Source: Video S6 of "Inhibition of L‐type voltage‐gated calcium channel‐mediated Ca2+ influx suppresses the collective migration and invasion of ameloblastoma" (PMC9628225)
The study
Ameloblastoma is a benign but locally invasive tumour of the jaw. The authors study L-type voltage-gated calcium channels in human ameloblastoma cells, using the channel blocker verapamil (VPM) and gene knockdown, and test what calcium entry does in cell aggregation, migration and invasion.

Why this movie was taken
It is part of the test of channel activity in cells cultured from patients' tumours. The cells were transfected with GCaMP7s, a calcium indicator (green, brighter when calcium rises), and stimulated with calcium chloride. Two panels side by side: left, labelled "Ca2+", calcium chloride without verapamil; right, labelled "Ca2+ w VPM", calcium chloride with verapamil. The printed clock runs from 0 to about 1 min 38 s; 116 frames, so about 0.86 s apart if evenly spaced. The moment calcium is added is not stated, and there is no scale bar in the frames. Video S1 is the same kind of test in the AM-1 cell line; the supplied caption says this file is the primary-cell version, but the frames alone cannot confirm it.

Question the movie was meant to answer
Does the calcium signal change over time in each panel, and do the two conditions differ?

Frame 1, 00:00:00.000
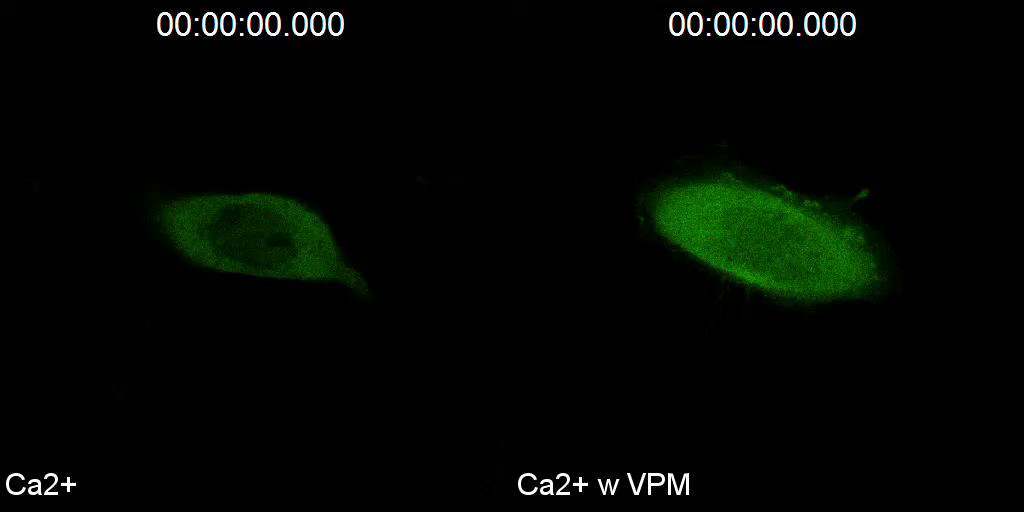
Each panel holds a single tumour cell. The untreated one is probably near resting calcium, although the time of calcium addition is unknown and this may not be a true baseline. Ameloblastoma arises from tooth-forming epithelium. Cells generally hold cytosolic calcium near 100 nM against millimolar levels outside, using pumps and exchangers at the plasma membrane and uptake into the endoplasmic reticulum. L-type channels open on depolarisation and let calcium flow down that gradient; verapamil blocks their pore. Added calcium chloride steepens the gradient, so the experiment asks how much entry depends on these channels. Store release, or entry by other routes, could also contribute.

GCaMP7s, whose calmodulin domain binds calcium and brightens the attached fluorophore, fills the cytoplasm of the untreated cell, which tapers into a short process. Its nucleus is dimmer, as expected for a sensor largely kept out of it, with a still darker spot that is probably a nucleolus. The verapamil cell is oval, with fine projections at its edge, and already brighter, with a less distinct nucleus and a brighter strip just inside one long edge. The strip could be raised calcium or simply a thicker edge. Overall brightness cannot be read as higher calcium, because a single-wavelength sensor also reports expression level, cell thickness and focus. Each cell must therefore be judged against its own start.

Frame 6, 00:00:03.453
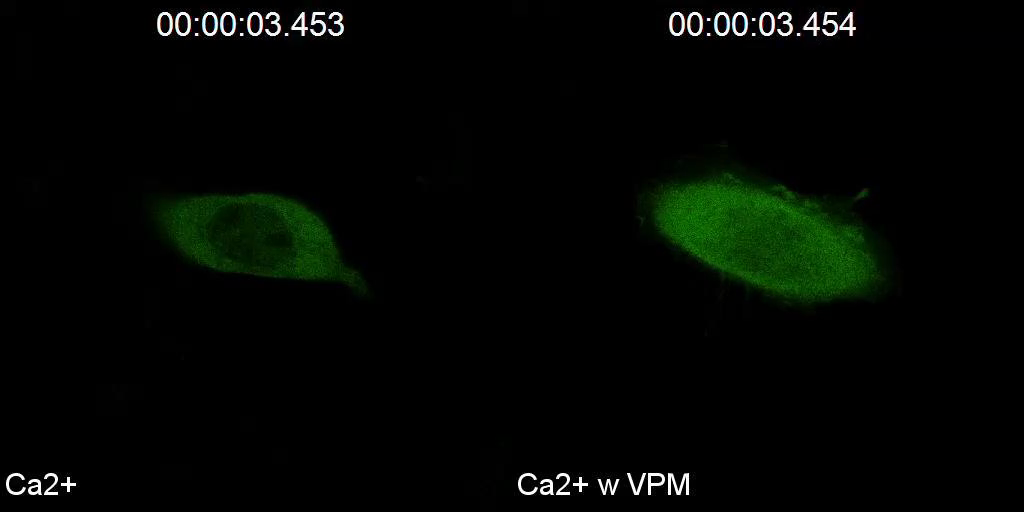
The verapamil-treated cell is losing signal, most strongly at its edge, as if clearing a local calcium rise that began before the recording. GCaMP7s falls about 30% in the bright strip inside the long edge within 3.5 s, against about 10% over the whole cell, with no sign of levelling off. Pumps, buffers and store uptake removing edge calcium would produce that local loss. Sensor bleaching probably adds a general fade: in the companion AM-1 movie both cells also dim in the opening seconds. Uniform bleaching does not explain why the strip falls three times as much as the cell.

The untreated cell holds steady, within about 2% of its start, with the nucleus dark against the cytoplasm and no bright spot or wave at the membrane or in the process, so entry and leak look balanced by removal. In other cells GCaMP7s responds to a rise well within a second, so a large, sustained increase should have shown. Either calcium chloride has not yet reached this cell, or little has entered. Only the untreated cell offers a stable reference here; the verapamil cell starts on a falling baseline, which can hide small rises and exaggerate later stability.

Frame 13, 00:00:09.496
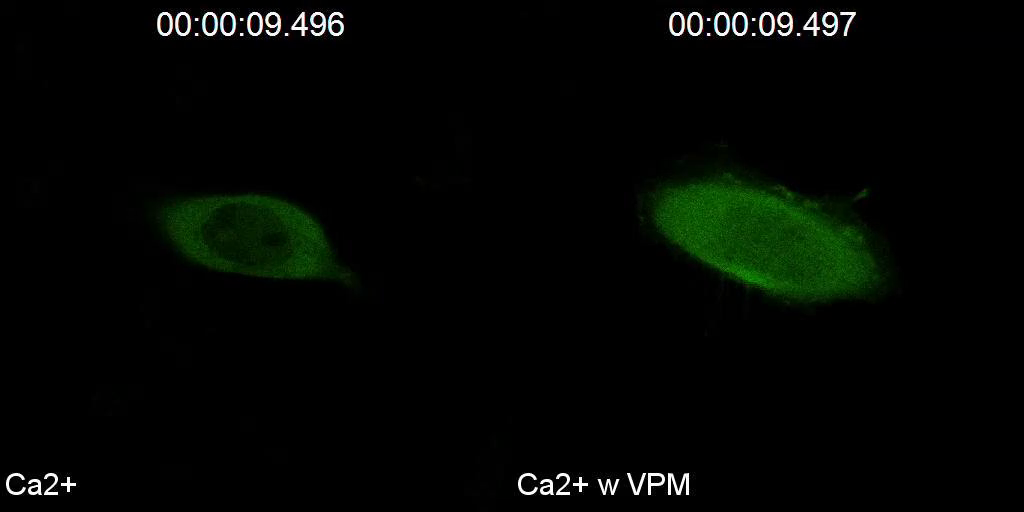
The verapamil-treated cell raises calcium locally, at the same long edge where its starting bright strip had just faded. The cell keeps dimming to 7.8 s; then GCaMP7s in a small patch inside that edge jumps by about half at 8.6 s, within one frame interval, and the patch is still there at 9.5 s, drawn out slightly along the edge. The rest of the cytoplasm, now well below its starting level, barely changes, so pumps and buffers are probably confining the calcium. A cluster of IP3 receptors releasing stored calcium could produce such a patch, as could entry through channels other than L-type or incompletely blocked L-type channels. A repeat at one site would suit a fixed cluster: in HeLa cells IP3-evoked puffs recur at a few immobile receptor clusters beside the plasma membrane (PMC8302619). A local thickening of the cell edge is less likely given the sudden onset.

The untreated cell shows no clear calcium rise. At 9.5 s its process looks fainter, and a second dark spot, probably another nucleolus, appears in the nucleus. Such a joint change suggests a shift in focal plane, perhaps from adding solution, rather than retraction, so its later brightness needs cautious comparison with the earlier reference.

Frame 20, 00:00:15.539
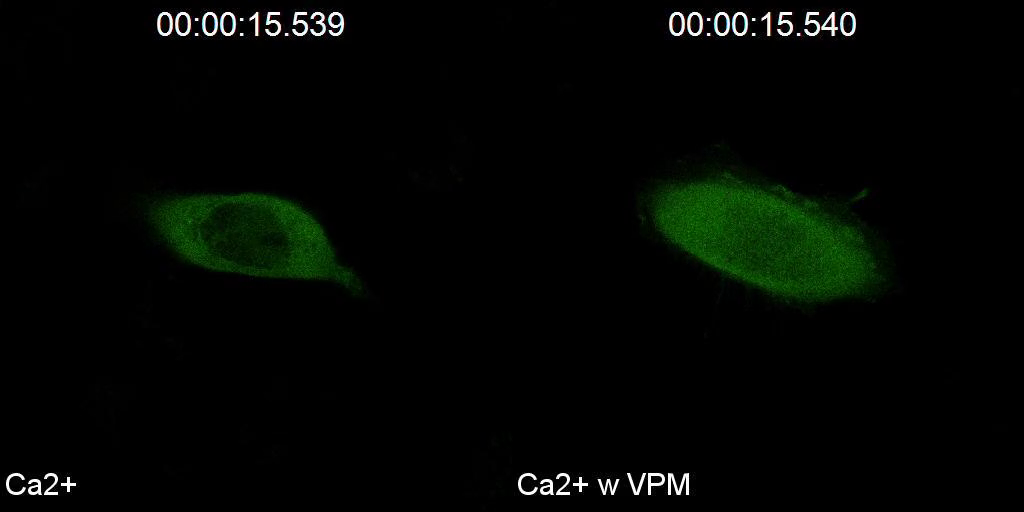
The verapamil-treated cell has held and then cleared its local calcium rise. The GCaMP7s patch under its long edge stays at full strength through 12.1 s, falls from 13.0 s and is gone by 15.5 s, without spreading as a wave. A sudden onset, about 3.5 s of plateau and then decay means that release or entry was sustained or repeated before it stopped; a single IP3 receptor puff is a brief event (PMC9971896). Pumps, buffers and diffusion then removed the excess, and the slow unbinding of GCaMP7s may stretch the fall. The reversal makes a lasting thickening of the edge unlikely. The source remains unknown, but this cell can still make small calcium signals in verapamil.

The untreated cell keeps losing its process and its far end from view until 13.0 s, then recovers both in one step at 13.8 s. Both ends and the outline change together while the nucleus stays, which supports a focal shift, now reversed, over retraction. The cell is then slightly brighter than before the shift, by roughly a tenth. A small calcium rise could be hidden in that difference, but nothing here separates the two, and no wave is visible.

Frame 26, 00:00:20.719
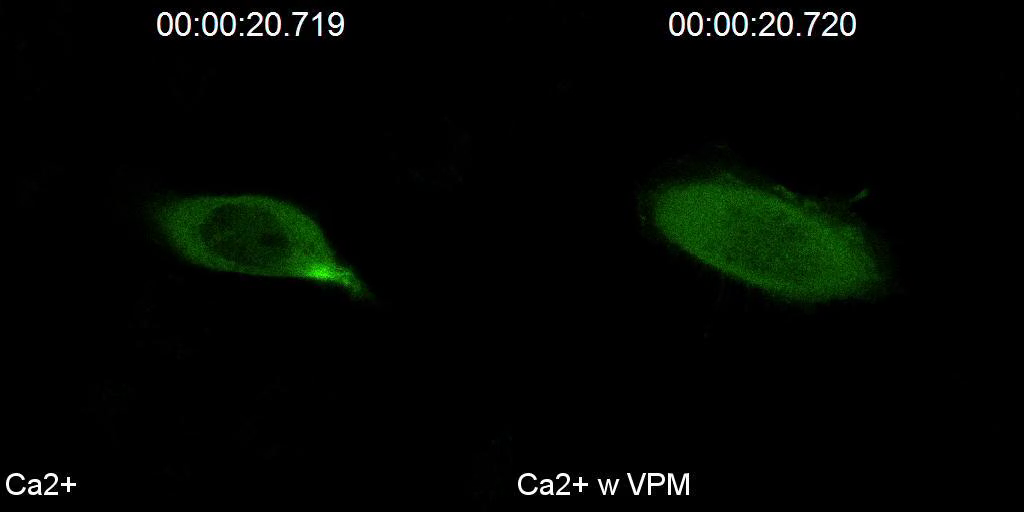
The untreated cell now starts a clear calcium rise in its process, and the rise is moving into the cell body. GCaMP7s stays steady until 19.0 s, brightens along the process by 19.9 s, and by 20.7 s is brightest at the process base, while the far cytoplasm and nucleus remain near their earlier level. With the nucleus and cell outline unchanged, a focal shift is unlikely to explain this.

A thin process has much membrane for its volume, so a modest influx, through L-type or other channels, could raise calcium there first. The peak moves inward and is brighter at the base than it was in the process, which suggests that calcium is triggering further release from the endoplasmic reticulum, for example through IP3 receptors, rather than only diffusing. Two frames cannot settle this.

The verapamil cell shows no new rise. The conditions now differ, but one cell each, with different shapes, cannot attribute that to L-type block.

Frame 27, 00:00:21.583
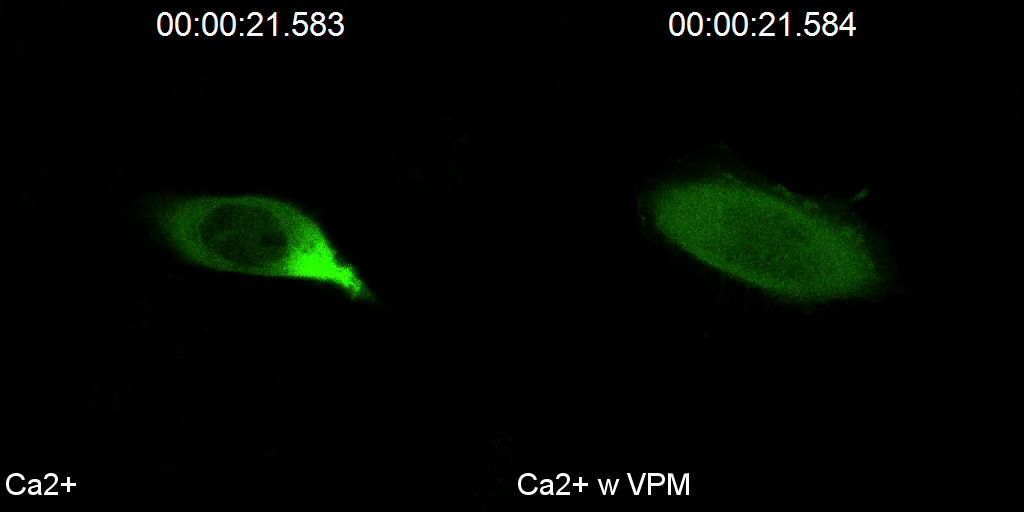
The untreated cell's calcium rise is growing and spreading, and has reached the cytoplasm beside the nucleus. In one frame interval GCaMP7s brightens strongly through the process and its base, and the bright region widens across that end of the cell to the near side of the nucleus. The far cytoplasm and the nuclear interior stay close to their earlier level, so the front has not yet passed the nucleus.

Diffusion alone would lower the peak as it spread. Here the signal gets both brighter and larger, so calcium is still being added, which strengthens the case for amplification. Calcium that enters probably sensitises IP3 receptors on the endoplasmic reticulum, each releasing cluster triggering the next, but continuing influx at the process base could contribute or suffice. The brightest zone is saturated in the display, so its true peak is unknown.

The verapamil cell shows no new rise, so the contrast widens, still with one cell per condition.

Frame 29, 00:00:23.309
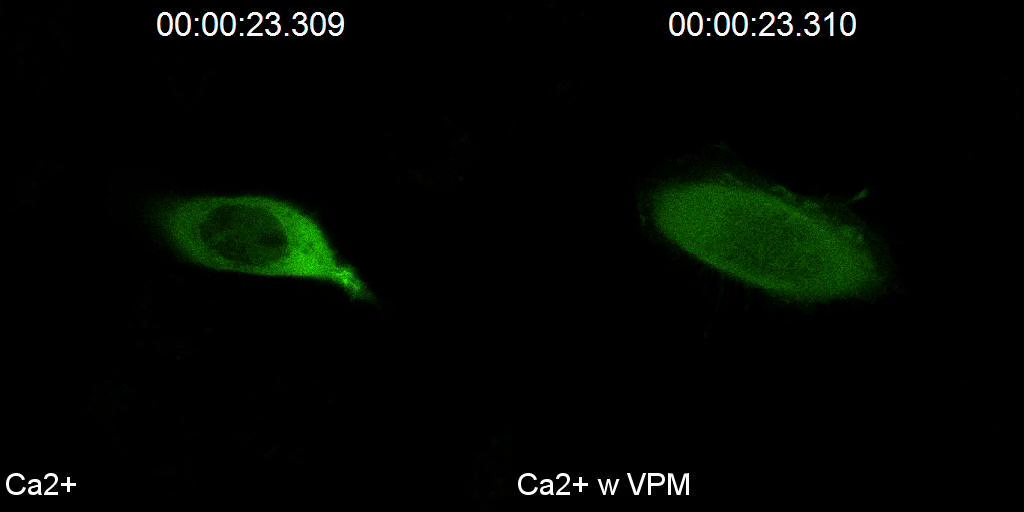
The untreated cell has stopped adding calcium at its process base faster than it removes it, and the local rise is collapsing and spreading out. GCaMP7s loses most of its saturated patch by 22.4 s and the base dims further by 23.3 s, while the cytoplasm between the process and the nucleus evens out to a moderate brightness and the signal extends into the flank beside the nucleus, which gains about a third. The far cytoplasm does not brighten. The nucleus stays much dimmer than the cytoplasm, but its side facing the process has gained about a third as well, so some calcium is probably entering through nuclear pores, although out-of-focus cytoplasm could add to this.

A peak that falls as it spreads is what diffusion, buffering and pumping produce once the source shuts off. So far this is a large local release or influx that has not regenerated across the cell. Channel inactivation, or calcium-dependent closure of IP3 receptors, could have ended it. The process keeps a few brighter spots, from lingering entry or simply folded, thicker membrane.

The verapamil cell shows no matching rise.

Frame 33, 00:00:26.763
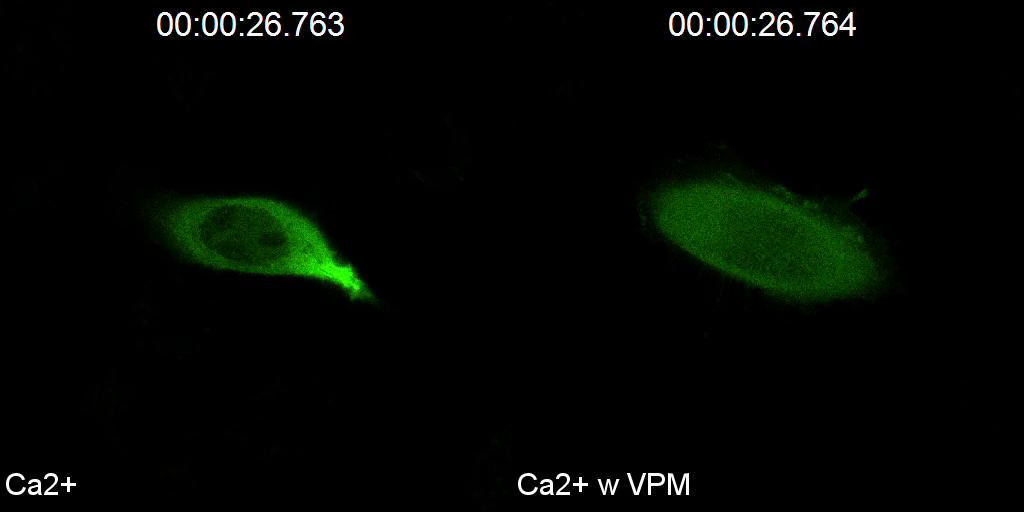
The untreated cell fires a second calcium rise from the same place before it has cleared the first. GCaMP7s keeps falling in the process and nearby cytoplasm until 25.0 s, but the process is then still about three times its resting brightness and the base about twice. The process brightens again by 25.9 s, and by 26.8 s its outer base is near saturation, about 6 s after the first rise began. The far cytoplasm does not follow. The nucleus and the flanks beside it keep brightening slowly, even while the source region fell, which fits calcium from the first rise diffusing onward rather than a new release there.

Starting twice in the process marks it as a favoured site, probably rich in entry channels or in readily triggered stores. A cell this small should depolarise almost uniformly, so voltage alone would not confine L-type entry there; clustered channels or local release could. Renewed firing on top of raised calcium means that the release or entry machinery recovered before calcium did. The pause would suit IP3 receptors or channels recovering from inactivation, though two events do not establish a rhythm.

The process's earlier bright spots faded substantially by 25.0 s, so lingering calcium explains them better than folded membrane alone. The verapamil cell shows no new rise.

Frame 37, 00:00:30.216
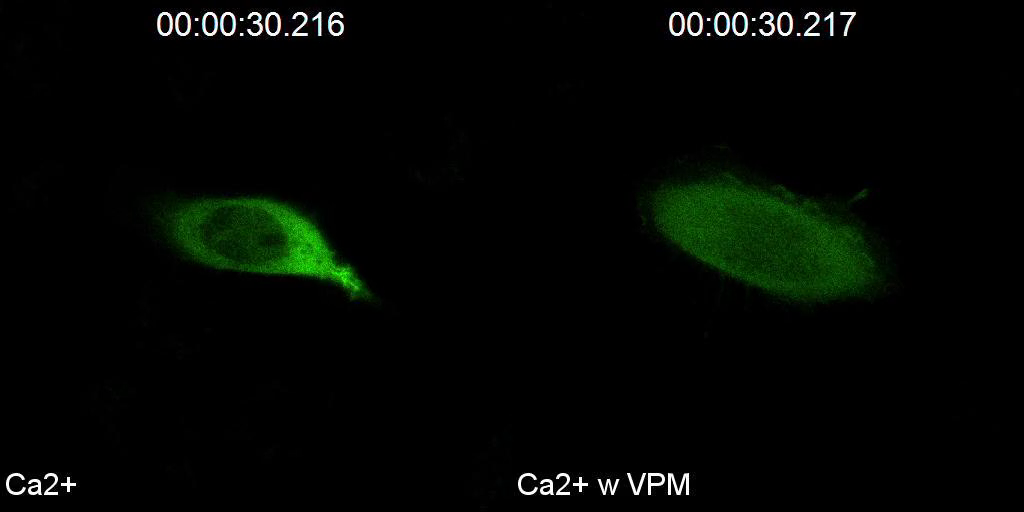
The untreated cell has completed its second calcium rise and is now clearing it, following the same course as the first but less high and more drawn out. GCaMP7s spreads from the process into the base and the cytoplasm beside the nucleus by 27.6 s. The base peaks at 27.6 to 28.5 s, then loses its near-saturated patch, and by 30.2 s it is dimmer though still raised, while the cytoplasm beside the nucleus has only just passed its peak. The far cytoplasm does not brighten. The nucleus, still the dimmest part, is now about 60% above rest on the side facing the process and about 30% on the far side, so calcium is probably diffusing through it. In hippocampal neurons the nuclear envelope is no barrier to calcium (PMC1950097), though it may be in other cells.

Stopping twice in the same region suggests that the release or entry machinery beyond it is too sparse or insensitive to pass the signal on, or that pumps and buffers, perhaps with mitochondria, remove calcium before it gets there. The falling phase again fits diffusion and removal after a brief source. The repeat does not identify L-type entry as the trigger.

The verapamil cell shows no rise; if anything it dims slightly, which bleaching could explain.

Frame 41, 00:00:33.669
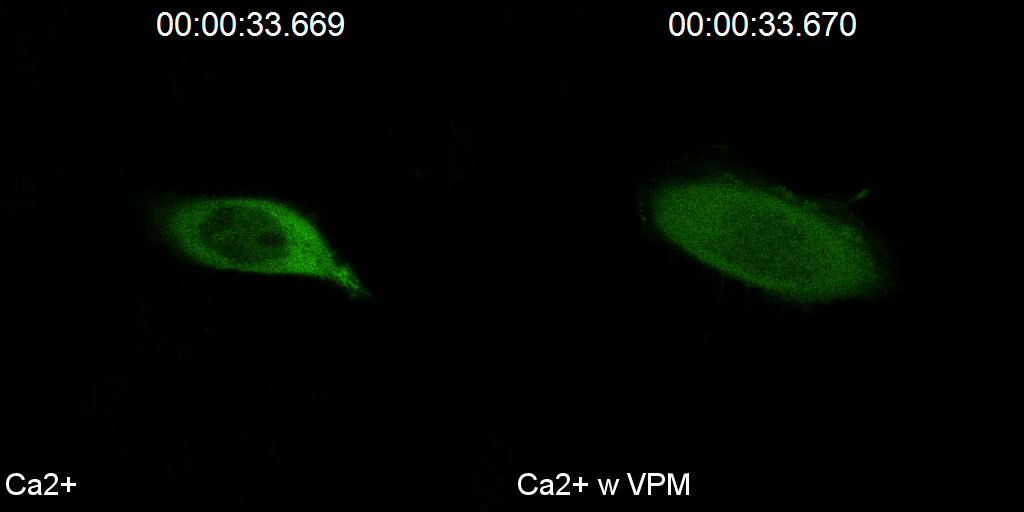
The untreated cell is now removing the calcium left by its second rise, and nothing new is being released or let in fast enough to reverse the fall. GCaMP7s dims gradually in the process, at its base and beside the nucleus through 33.7 s, while the far cytoplasm does not brighten in return. The nucleus and the narrow flanks beside it hold their raised level, so some calcium has moved inward and leaves there more slowly. Spreading alone would carry more calcium to the far end, so net removal probably dominates, by pumps and exchangers at the plasma membrane and uptake into the endoplasmic reticulum, although a small gain at the far end could escape the sensor. The process end stays brighter than at rest, from residual calcium or a thicker cell there.

The first two rises began about 6 s apart, so a regular rhythm would have started a third near 32 s. None appears, which argues against a fixed clock and suits chance triggering at an excitable site, or slower recovery of stores or channels after two events.

The verapamil cell stays nearly steady, with no second local patch.

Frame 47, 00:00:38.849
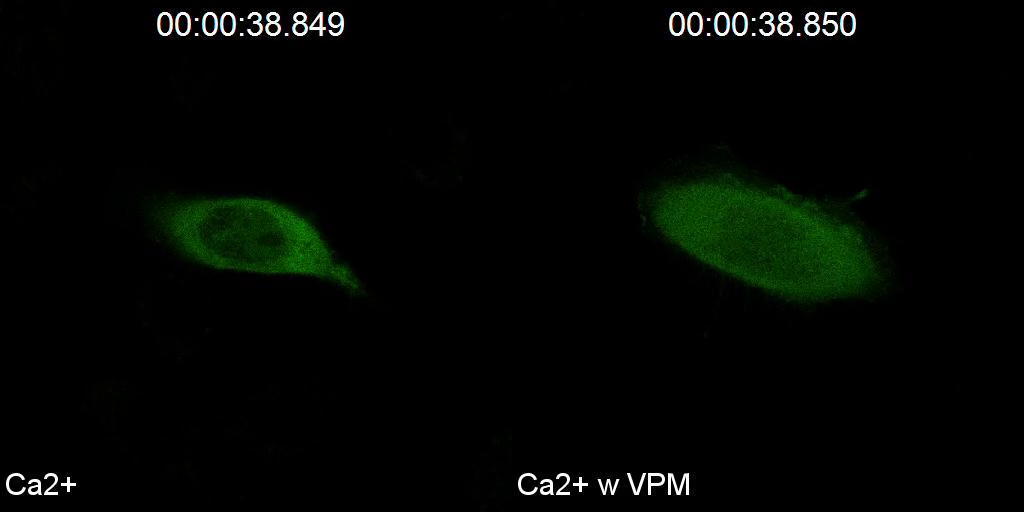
The untreated cell is still clearing its second calcium rise, steadily rather than abruptly. GCaMP7s keeps falling from 33.7 to 38.8 s in the process and its adjoining cytoplasm, halving its excess about every 3.5 s at the base and every 5 s beside the nucleus. By 38.8 s roughly an eighth of the base's excess and a quarter of that beside the nucleus remain, so both are still clearly brighter than the far cytoplasm. The nucleus lags, with about half its gain left, as expected if calcium leaves it only by diffusing back to the cytoplasm, where pumps and exchangers act. A loss concentrated where calcium had risen fits removal better than bleaching, which should dim the whole cell. The bright end of the process fades too, so lingering calcium explains much of it. GCaMP7s is a slow-releasing variant, slower to recover than 7f in worm neurons (PMC10542313), so calcium itself may have fallen somewhat sooner.

About 13 s have passed since the second rise began without a third, further weakening the idea of a 6 s rhythm. Depleted stores, inactivated channels or simply no trigger could explain the quiet. The verapamil cell stays nearly steady, so over this interval the two conditions do not clearly differ in new activity.

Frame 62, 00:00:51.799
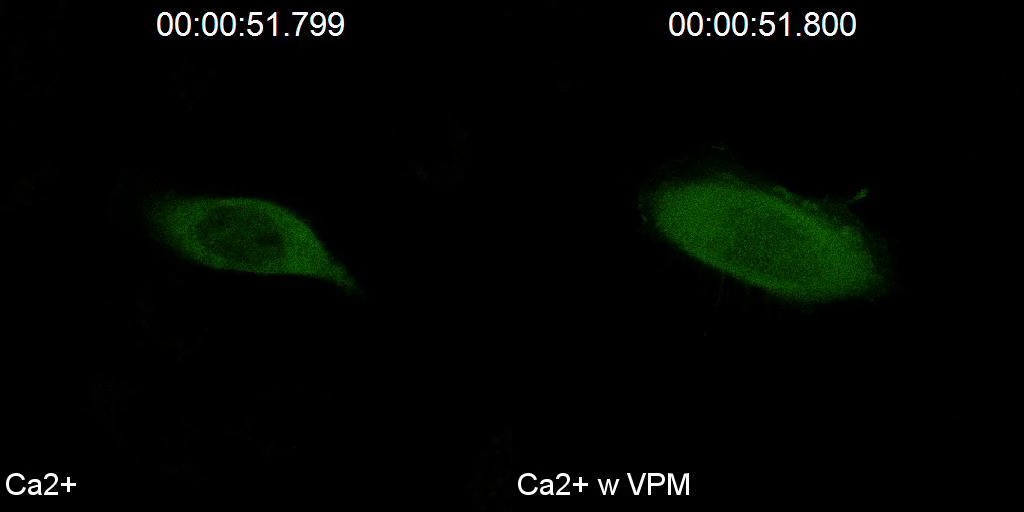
The untreated cell has returned to rest and stays quiet, with entry and leak again matched by extrusion and store uptake. GCaMP7s finishes its slow fall: the process base is back to its level before the first rise by about 51 s, and the nucleus to nearly its own. The far cytoplasm now sits about a quarter below its earlier level, although it never took part in the rises. That broader loss could be bleaching, a slow change in focus or a small fall in resting calcium, whereas the extra loss in the process and nucleus is better explained by the last excess calcium being cleared.

No third rise is visible, about 26 s after the second began. If the added calcium is still present, a steeper gradient alone does not keep this cell's calcium high: its entry channels are probably mostly closed or inactivated, and its pumps cope with the leak.

The verapamil cell shows no clear calcium rise; its signal bottoms out near 48 s, about a third below its start, and then levels off. Both cells are quiet, so this interval shows no verapamil effect.

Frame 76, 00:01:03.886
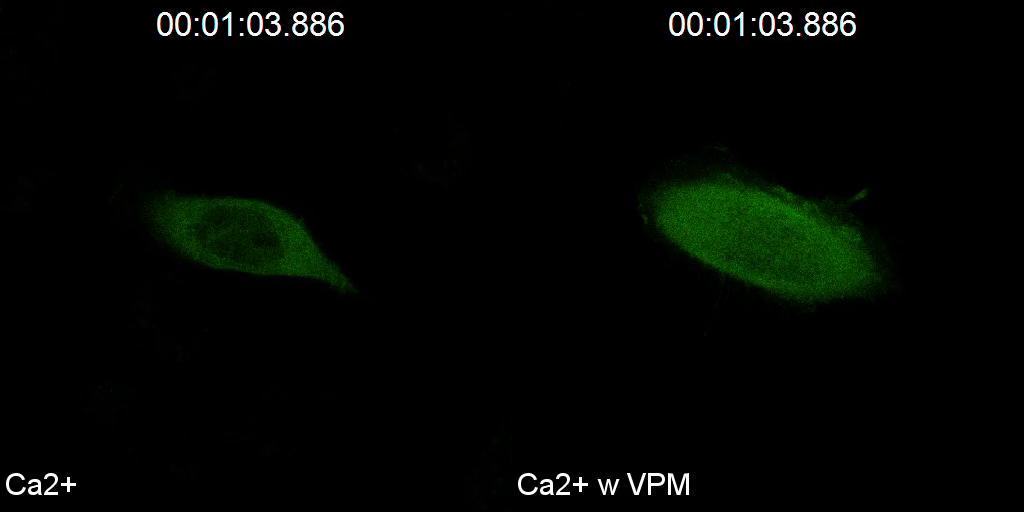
The verapamil-treated cell makes two local calcium signals at one new site, near the long edge opposite its first patch. GCaMP7s jumps by about a quarter there at 56.1 s, within one frame interval, widens to 57.0 s and has mostly faded by 60.4 s. The same site brightens again at 61.3 s and peaks at 63.0 s, about 40% above its earlier level. Firing twice at one place suits a fixed cluster of IP3 receptors or of unblocked channels. After the second signal, brightness spreads through that half of the cell and toward its broad end, and by 63.9 s the whole cell is about 10% brighter than before, with its nucleus less distinct. Starting from a local source and spreading outward fits escaping calcium better than a shift in focus, which should change the cell all at once. Verapamil has therefore not silenced this cell; the source could be stores, other channels or incomplete block.

The untreated cell stays at rest, with no third rise about 38 s after the second began. It dims slightly near the process, and its nucleus has begun to shift slowly away from the process as the process tip draws in. Activity now lies in the verapamil cell, so this interval provides no evidence that verapamil suppresses calcium entry.

